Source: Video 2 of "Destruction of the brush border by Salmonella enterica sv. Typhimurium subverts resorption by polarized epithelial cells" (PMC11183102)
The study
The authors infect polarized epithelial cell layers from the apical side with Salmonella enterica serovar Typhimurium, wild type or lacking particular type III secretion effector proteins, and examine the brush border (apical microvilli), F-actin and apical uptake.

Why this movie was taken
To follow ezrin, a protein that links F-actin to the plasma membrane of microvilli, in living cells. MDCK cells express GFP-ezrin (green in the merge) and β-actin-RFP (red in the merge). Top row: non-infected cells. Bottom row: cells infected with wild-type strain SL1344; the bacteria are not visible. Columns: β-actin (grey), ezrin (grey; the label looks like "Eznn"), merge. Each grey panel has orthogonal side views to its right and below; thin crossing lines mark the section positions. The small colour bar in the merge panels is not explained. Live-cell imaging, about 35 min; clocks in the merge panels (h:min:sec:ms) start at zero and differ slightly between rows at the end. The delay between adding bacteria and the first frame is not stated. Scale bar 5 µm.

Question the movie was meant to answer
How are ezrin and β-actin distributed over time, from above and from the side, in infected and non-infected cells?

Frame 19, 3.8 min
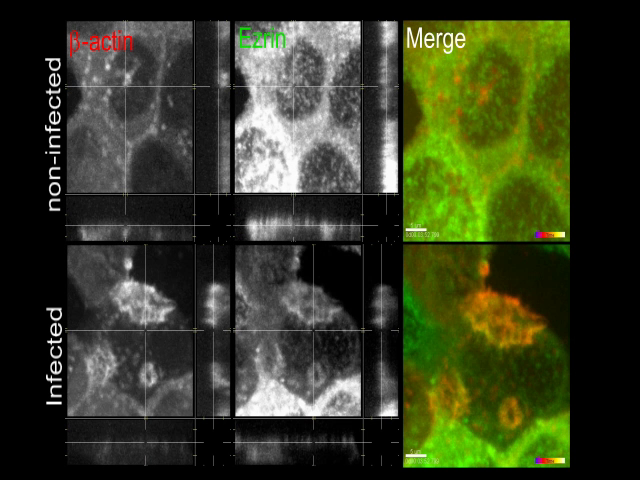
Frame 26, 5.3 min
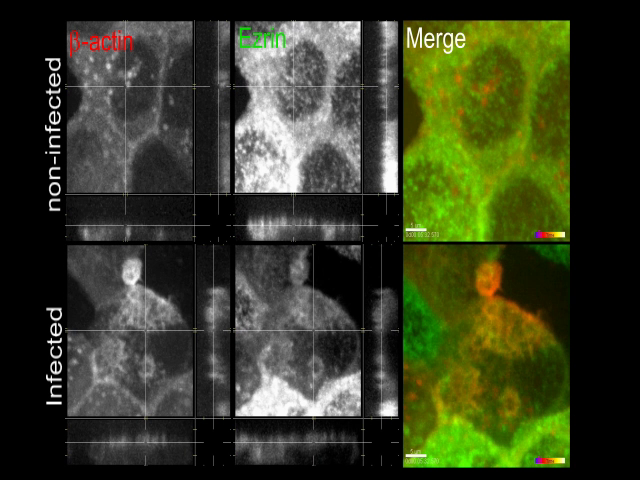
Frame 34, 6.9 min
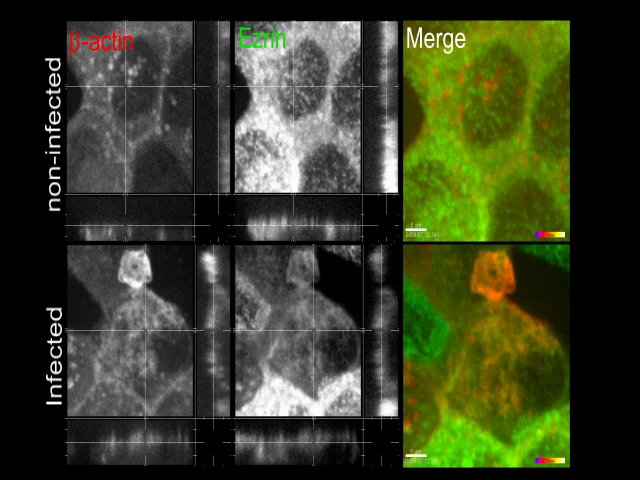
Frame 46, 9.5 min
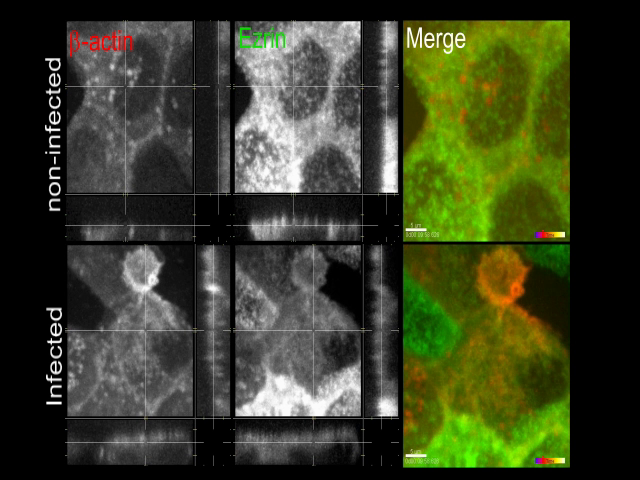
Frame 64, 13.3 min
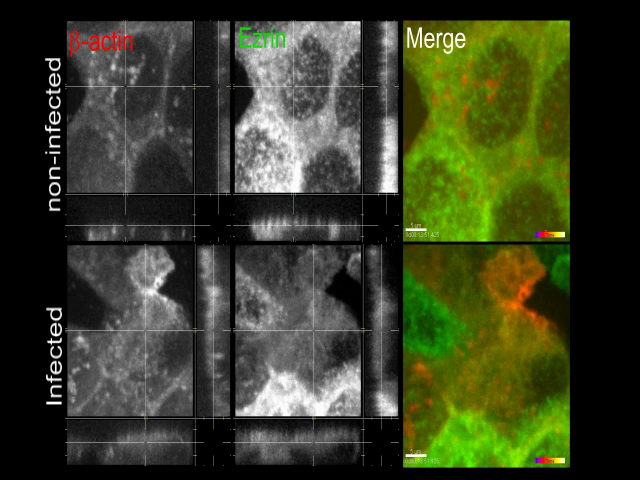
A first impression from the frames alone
Brush-border ezrin is lost over the whole apex, apparently following the spreading actin mesh. Seen: at 3.8 min the ruffles are still discrete and ezrin puncta remain between them. By about 7-8 min the ruffles have merged into an actin mesh over most of the apex, with the ezrin-punctate area shrinking ahead of it. By about 13 min side-view ezrin is mostly a smooth band. Known: invasion ruffles are local, and infected MDCK cells can end with reticular apical actin and no microvilli. Inference: a spreading front of actin, or of effector and GTPase activity, may convert microvilli as it arrives, so local ruffles would become a cell-wide effect. Loss ahead of the mesh would instead suggest a diffusible signal or competition for actin. The layer also rises in the stack, so part of the change seen from above is optical.

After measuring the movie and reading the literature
Ezrin dots blur as infection-driven actin covers cell
In the one Salmonella-infected cell that could be followed, spots of the microvillus protein ezrin blur over about 10 minutes as an actin mesh spreads over the cell top; the source paper already reports the ezrin change, and what drives it was not tested.

The tests that would decide the mechanism could not be run: no raw stacks, no visible bacteria, no GTPase sensor and only one infected ezrin cell. What follows holds for that cell.

Ezrin puncta do disappear across its exposed apex. At 3.8 min separate ruffles are visible with puncta between them; by 7-8 min mesh covers most of the apex, and by 11-13 min the side view is nearly smooth. The cell top rises out of the fixed plane, so I followed it in the side views. Relative streak contrast fell from about 0.5 to 0.06-0.07 by 11.6 min, while the non-infected row kept 0.10-0.22 and a neighbouring area without an actin rise kept its texture. Focus alone is therefore unlikely, although the patch that seems to shrink ahead of the mesh from above is partly a view beneath the apex.

Timing partly fits the first reader's idea. Across six definitions, ezrin fill-in between streaks and local actin rise differed by a median of 0.6 min or less in both sections, but only 34-75% of positions agreed that closely. In XZ arrivals spread from about 4 to 9 min; in YZ the spread is about two frames, so that section hardly tests a front. At the cell edge ezrin led actin. Streak amplitude did not drop on arrival; it roughly halved 5-10 min later. 'Loss following the mesh' is thus too simple: much of the early change is added signal between streaks. I first read this as apical ezrin rising fourfold, but a neighbour, the background above the cell and the cell interior brightened too, and early dark pixels were clipped. That claim is withdrawn.

A propagating signal is not needed. Figure 8D places later bacteria at several sites by 4:59, by the authors' inference, so local ruffles may simply merge. In Video 1's one wild-type cell, distant F-actin falls about 70% while the ruffle is still growing and before mesh arrives. PMC10018140, the nearest paper I opened, reports such distant decay in 14 events and attributes it to villin and G-actin use. In the ezrin movie I found no loss ahead of the mesh along XZ, but filming began after the first ruffles. Cause remains untested.

The source paper already states that ezrin leaves microvilli, enters ruffles, does not recover at the apical membrane and remains in apical cytoplasm, citing this movie. I looked at Figs 3, 5, 6, 8, 9 and Supplementary Fig 1. What is left as new is position-by-position timing in one cell.

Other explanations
(1) A travelling actin/GTPase front converts microvilli on arrival (the reader's main idea). For: XZ arrival spread of 4-9 min with correlated ezrin timing. Against: streak amplitude does not drop on arrival; stepwise XZ advance; almost no spread in YZ; several probable foci; opposite order in Video 1. About 0.12. 
(2) Cell-wide loss ahead of the mesh by diffusible activity or actin competition. For: Video 1 SL WT, distant F-actin 54 to 15 and mid-distance 78 to 29 between 11.7 and 15.4 min while the ruffle went 90 to 219 and the neighbour stayed 35-38; PMC10018140 reports the same over 14 events per strain; ezrin led actin at the cell edge. Against: no fall of depth-maximum ezrin ahead of the mesh in XZ and no clear fall of streak RMS before arrival. Filming starts after the first ruffles, so an early phase may be missed. About 0.2 as the main cause of the ezrin change. 
(3) Optics and display: rising cell top, haze, black clipping. For: background and sub-apical signal rise, clipping early; XY contrast falls in the control too. Against: tracked streak RMS also falls (from 7-9 to about 4.5) and the kymograph streaks disappear, while control streaks persist. About 0.13 as the main cause, though it certainly contributes.

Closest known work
PMC11183102 (source, opened): same movie and same main result; no spatial timing. 
PMC10018140 (opened), nearest other paper: same lab and MDCK system. Whole brush-border effacement by wild type or SopE alone, in parallel with ruffles, measured with a box on the ruffle and one distant box, 14 events per strain, exponential decay attributed to villin and G-actin use; reticular actin extends over the entire apical side. Same: a local ruffle accompanies cell-wide microvillus loss. Differs: Lifeact not ezrin, and loss at a distance rather than with the mesh. 
PMC6863815 and PMC7224572: abstracts only, not opened. 
Left as new: only the position-by-position timing of ezrin fill-in against actin in one cell.

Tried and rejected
A check's kymograph had an indexing error and is discarded (replaced by). My first claim that apical ezrin rises fourfold is withdrawn as a specific result after a check (neighbour, background and sub-apical rise; black clipping). Fixed-plane XY contrast was rejected as a test (control falls, apex leaves the plane). Early YZ depth-maximum values were rejected (ruffle in background). No constant front speed was fitted. Ezrin-actin fine-structure correlation (0.4-0.9) was dropped as evidence because it is also high at 0.6 min (0.67-0.78). Needed but not possible here: raw z-stacks, more infected ezrin cells, visible bacteria, Rac/Cdc42 sensor, phospho-ezrin, effector mutants with ezrin.

